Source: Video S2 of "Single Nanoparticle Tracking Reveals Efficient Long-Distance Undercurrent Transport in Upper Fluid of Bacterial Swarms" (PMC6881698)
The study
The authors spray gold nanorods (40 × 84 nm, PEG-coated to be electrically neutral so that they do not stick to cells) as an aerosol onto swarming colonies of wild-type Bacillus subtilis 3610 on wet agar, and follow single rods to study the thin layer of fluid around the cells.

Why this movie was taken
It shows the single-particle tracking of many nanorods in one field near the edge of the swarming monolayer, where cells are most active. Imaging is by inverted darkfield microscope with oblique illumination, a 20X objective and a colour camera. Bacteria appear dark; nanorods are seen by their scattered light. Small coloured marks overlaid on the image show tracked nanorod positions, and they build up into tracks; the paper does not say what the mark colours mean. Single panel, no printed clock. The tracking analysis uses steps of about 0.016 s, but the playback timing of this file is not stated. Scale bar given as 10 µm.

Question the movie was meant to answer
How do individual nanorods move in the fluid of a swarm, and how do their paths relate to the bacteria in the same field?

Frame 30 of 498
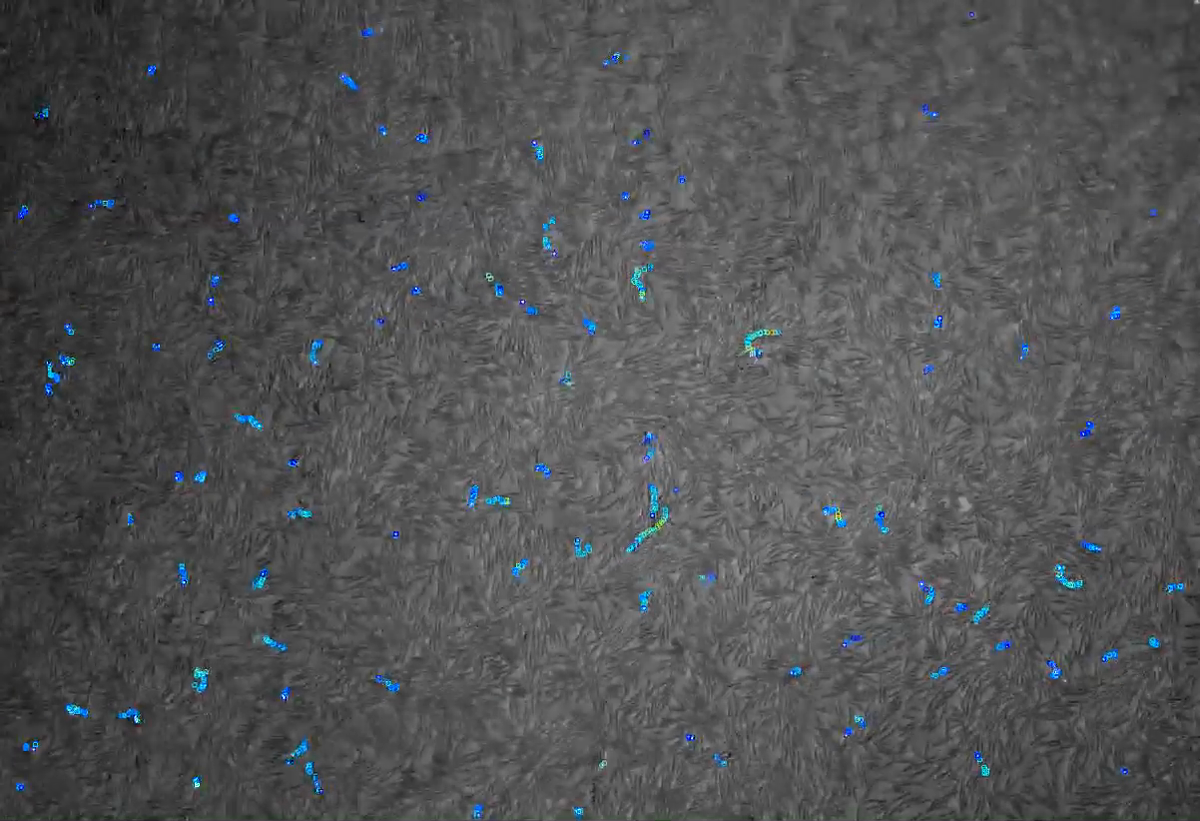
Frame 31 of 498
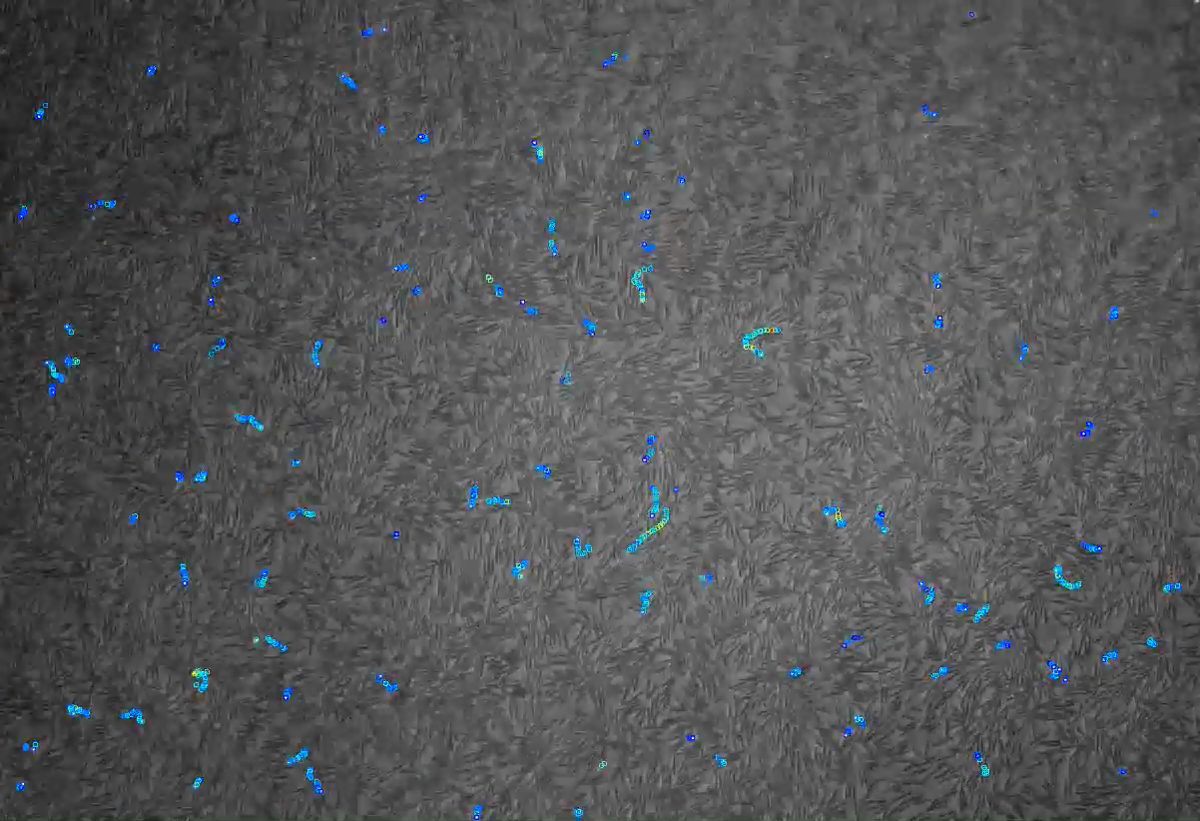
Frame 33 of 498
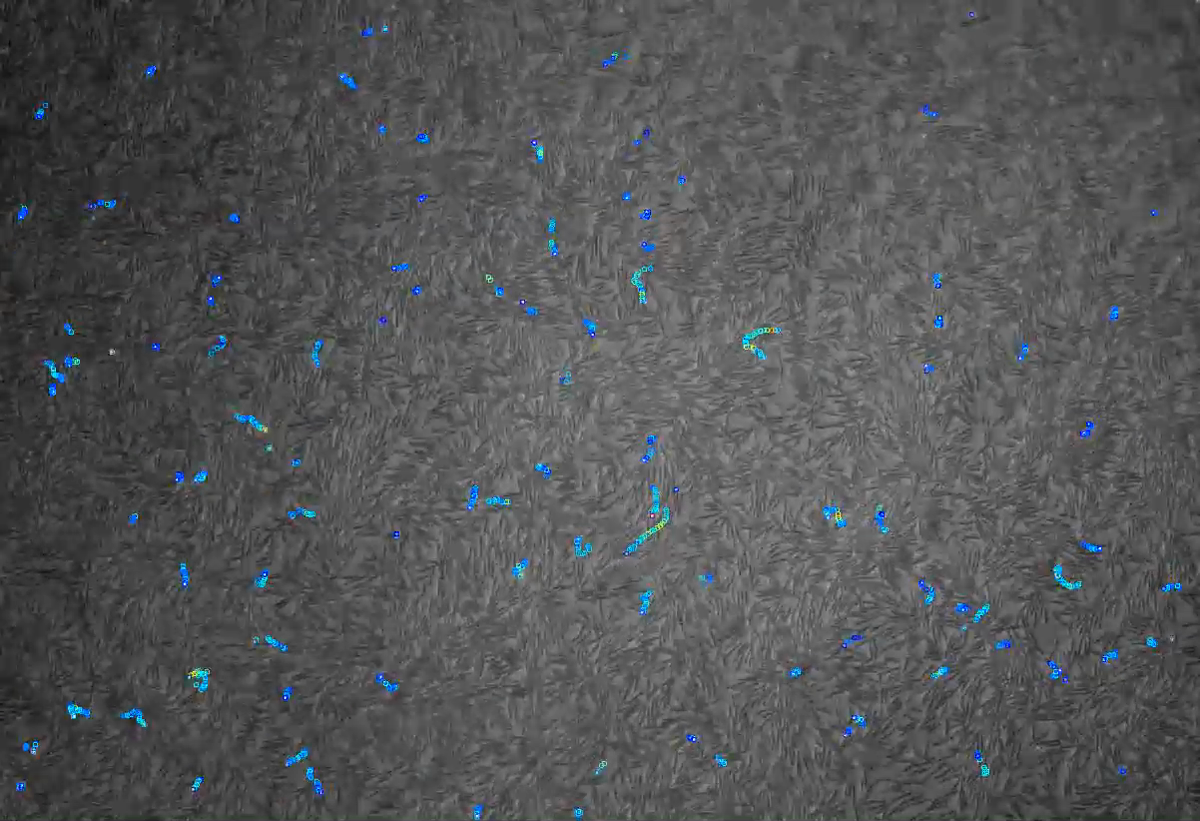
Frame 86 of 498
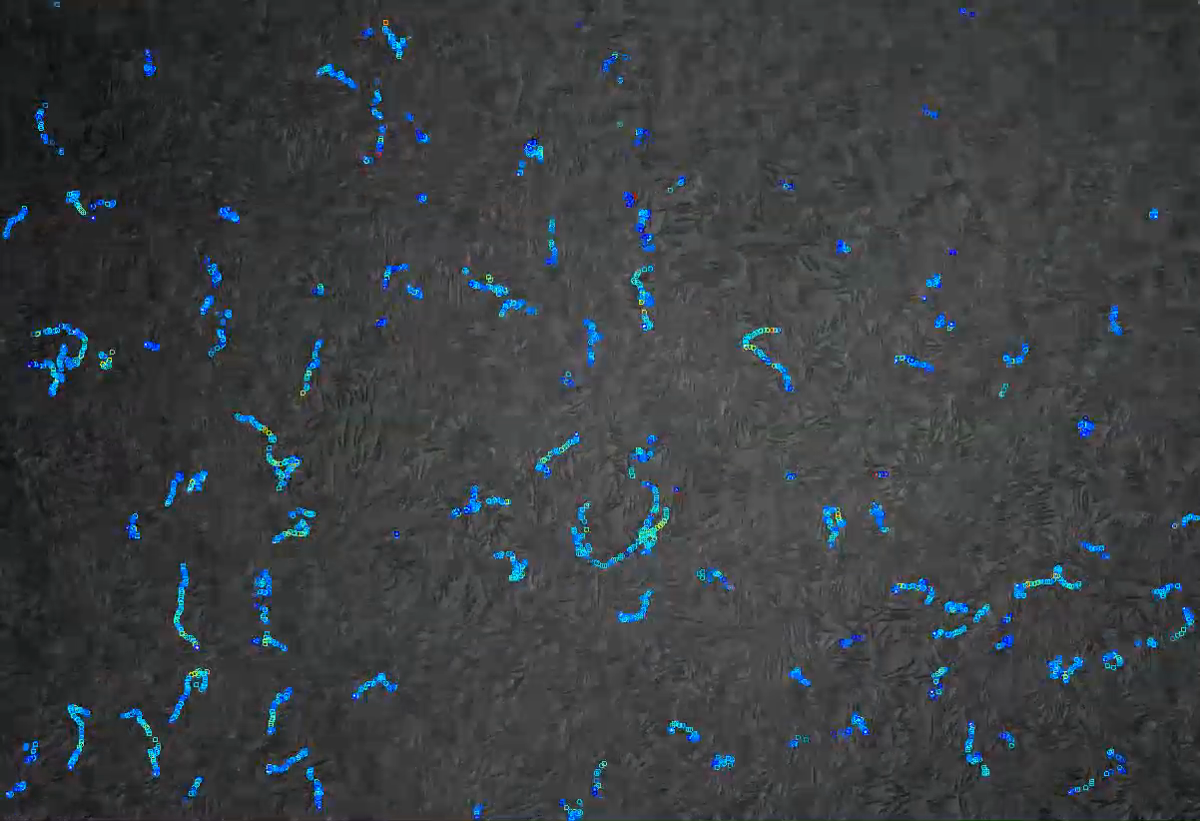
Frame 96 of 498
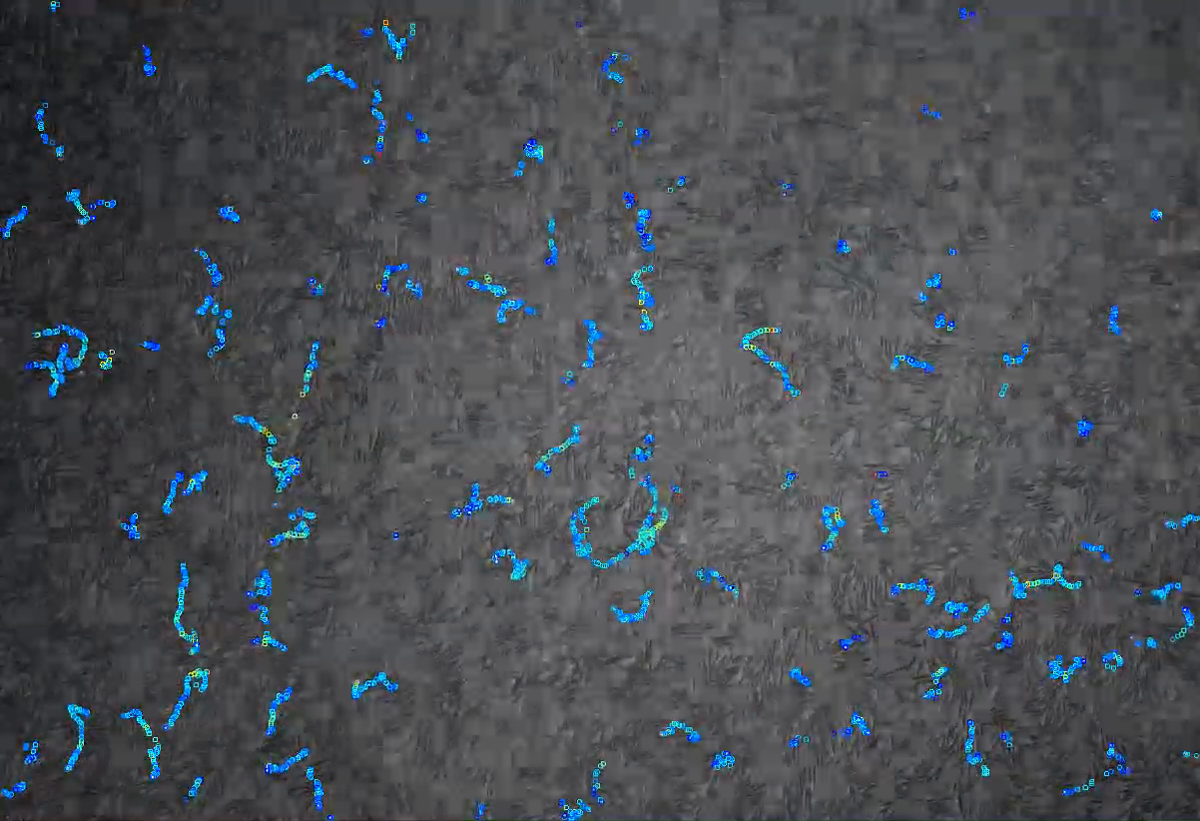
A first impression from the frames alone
Later nanorods retrace lanes used by earlier rods long after the cells there should have rearranged. Seen: a rod lays a short diagonal path into the future tangle at about frames 15-57. A second path drops straight toward it, turns sharply and runs onto the start of that lane by about frames 171-199. A further, nearly parallel branch appears beside it at about frames 214-242. Nearby, a rod runs at about frames 128-185 onto the start of a track laid at about frames 43-86, follows it for some cell lengths, then leaves it. The notes' companion-movie measurement says the cell pattern loses most of its resemblance to itself in about sixteen frames, so the lanes appear to outlast the cell arrangement many times over (that measurement covers the central field). Inference: something slower than the cells guides the flow, such as agar relief, a film-thickness channel or a persistent mean flow. Chance overlap within a weak shared drift is the main alternative.

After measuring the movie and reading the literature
Overlapping nanorod paths are probably chance crossings
In this movie two later gold nanorods briefly touched paths left by earlier ones over a bacterial swarm, but rods crossing the same spot much later shared no heading beyond chance, so lasting flow lanes are not supported, though weak ones cannot be ruled out.

Two limits come first. Agar relief and film depth were not imaged. And rods within lane distance did not show the expected agreement even at short lags: 6 parallel and 7 opposed passes in the main movie, and 0.04±0.14 in the companion movie. The null below is therefore moderate, not decisive.

The first reader saw later nanorods running onto older paths after the cells beneath had rearranged. The cell premise holds: in the lane region the pattern correlation is 0.19 after 16 frames and 0.05 after 64.

Of three later passes, two are separate rods. On the diagonal, a rod left a path during frames 1-57. A second came from above, touched the start of it at about frames 193-204 for some 8-10 pixels, half a cell, then ran 14-18 pixels to one side. The "further branch" is this same rod. One short track piece on the old marks at frames 202-215 may be a ghost, untested. On the long track, a later rod stayed within about 5 pixels of the old path for one cell length and left at an angle.

Are such contacts more common than chance? At lags of 20-60 frames, 6 of 62 close pairs shared a heading, against 4.8 expected from shifted tracks; at 60-150 it was 5 of 79 against 7.6. Five planted copies were found in 5 of 5 trials by this count, though not by mean cosine. In the companion movie, rods 20-80 pixels apart agree at lags of 10-20 frames (about 0.26) and not at 20-150.

Several results lean the other way. Close pairs of any heading exceed the surrogates threefold; broken tracks of lingering rods are my guess, untested. At lags of 150-500 frames parallel passes are 20 against 10 expected (p=0.047), with opposed passes also raised. On the dark side, agreement at 12-50 pixels is slightly positive at lags of 30-80 frames (0.08±0.04 and 0.08±0.03). Time-averaged cell flow has a split-half correlation of 0.18, possibly fixed image pattern. A weak, broad, lasting flow thus remains possible.

The paper reports swirls of about 0.2 s and single rods keeping direction longer, which explains the branch. It does not discuss path re-use in the text read; Figures 3 and 4 were read by legend only. The nearest outside paper, on B. subtilis swarm film, found irregular, unsteady vorticity.

Seen: two brief contacts in one movie. Inferred: chance. The authors' raw track table would decide it.

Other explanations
1. Fixed guide (agar relief, film-thickness channel), about 8%. For: excess revisits; B ran beside A's path. Against: no heading excess at lag 20-150 frames. Untested: depth and relief were not imaged, and the control at lane distance failed.

2. Weak persistent mean flow making lanes, about 7%. For: small mean rod drift (-0.09, +0.07 px/frame); small positive agreement at 12-50 px on the dark side at lag 30-80 (0.08±0.04, 0.08±0.03); split-half correlation 0.18 for time-averaged cell flow in mmc2; cell-flow autocorrelation 0.10 at 32 frames. Against: agreement is not seen within 12 px, where lanes should be strongest; the split-half value may reflect fixed pattern (static texture about 0.28 including the scale bar). A weak broad background remains plausible.

3. One rod's directional persistence. For: it explains the branch, since B headed mostly down-right through frames 159-253. It does not explain the A-B or C-D contacts. Part of the best explanation.

4. Linking or drawing artefact, about 5% as the whole answer. For: permanent marks, fragmentary tracks, codec smears (frame 206). Against: bright cores show B and D as moving rods.

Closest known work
Nearest: PMC6881698 (source, opened). Same data; brief swirls and single-rod persistence reported, path re-use not discussed in the text read. What is left as new here is only a check of path re-use, with a null result.

PMC4613199 (opened, passages): submicron beads on a B. subtilis swarm film; vorticity "irregular and unsteady". Consistent with no fixed lanes; larger tracers, PIV rather than rod tracking.

PMC9633063 (opened, passages): lasting open canals in P. aeruginosa colonies, tens to hundreds of µm wide; flagellar motility presumed to prevent stable courses. Different organism and scale.

PMC6470179 (opened, passages): stable circulating stream 20-30 µm wide in P. mirabilis, motile rings also in B. subtilis; sessile colonies, not cell-scale lanes in a swarm monolayer.

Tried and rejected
Counting newly coloured pixels and detecting white cores in single frames: swamped by the growing mark grid, replaced by cores minus a three-frame temporal median. Two earlier scripts failed on memory or time. Restricting to x<350 or to frames below 300 did not reveal a significant same-heading excess at lags of 20-150 frames. Mean cosine was too insensitive to find 5 planted lanes, so same-heading counts carry the argument. Not run: a rate-matched test conditioned on the excess of close pairs, lane-by-lane surrogates, and the lane tests in mmc4-mmc8.

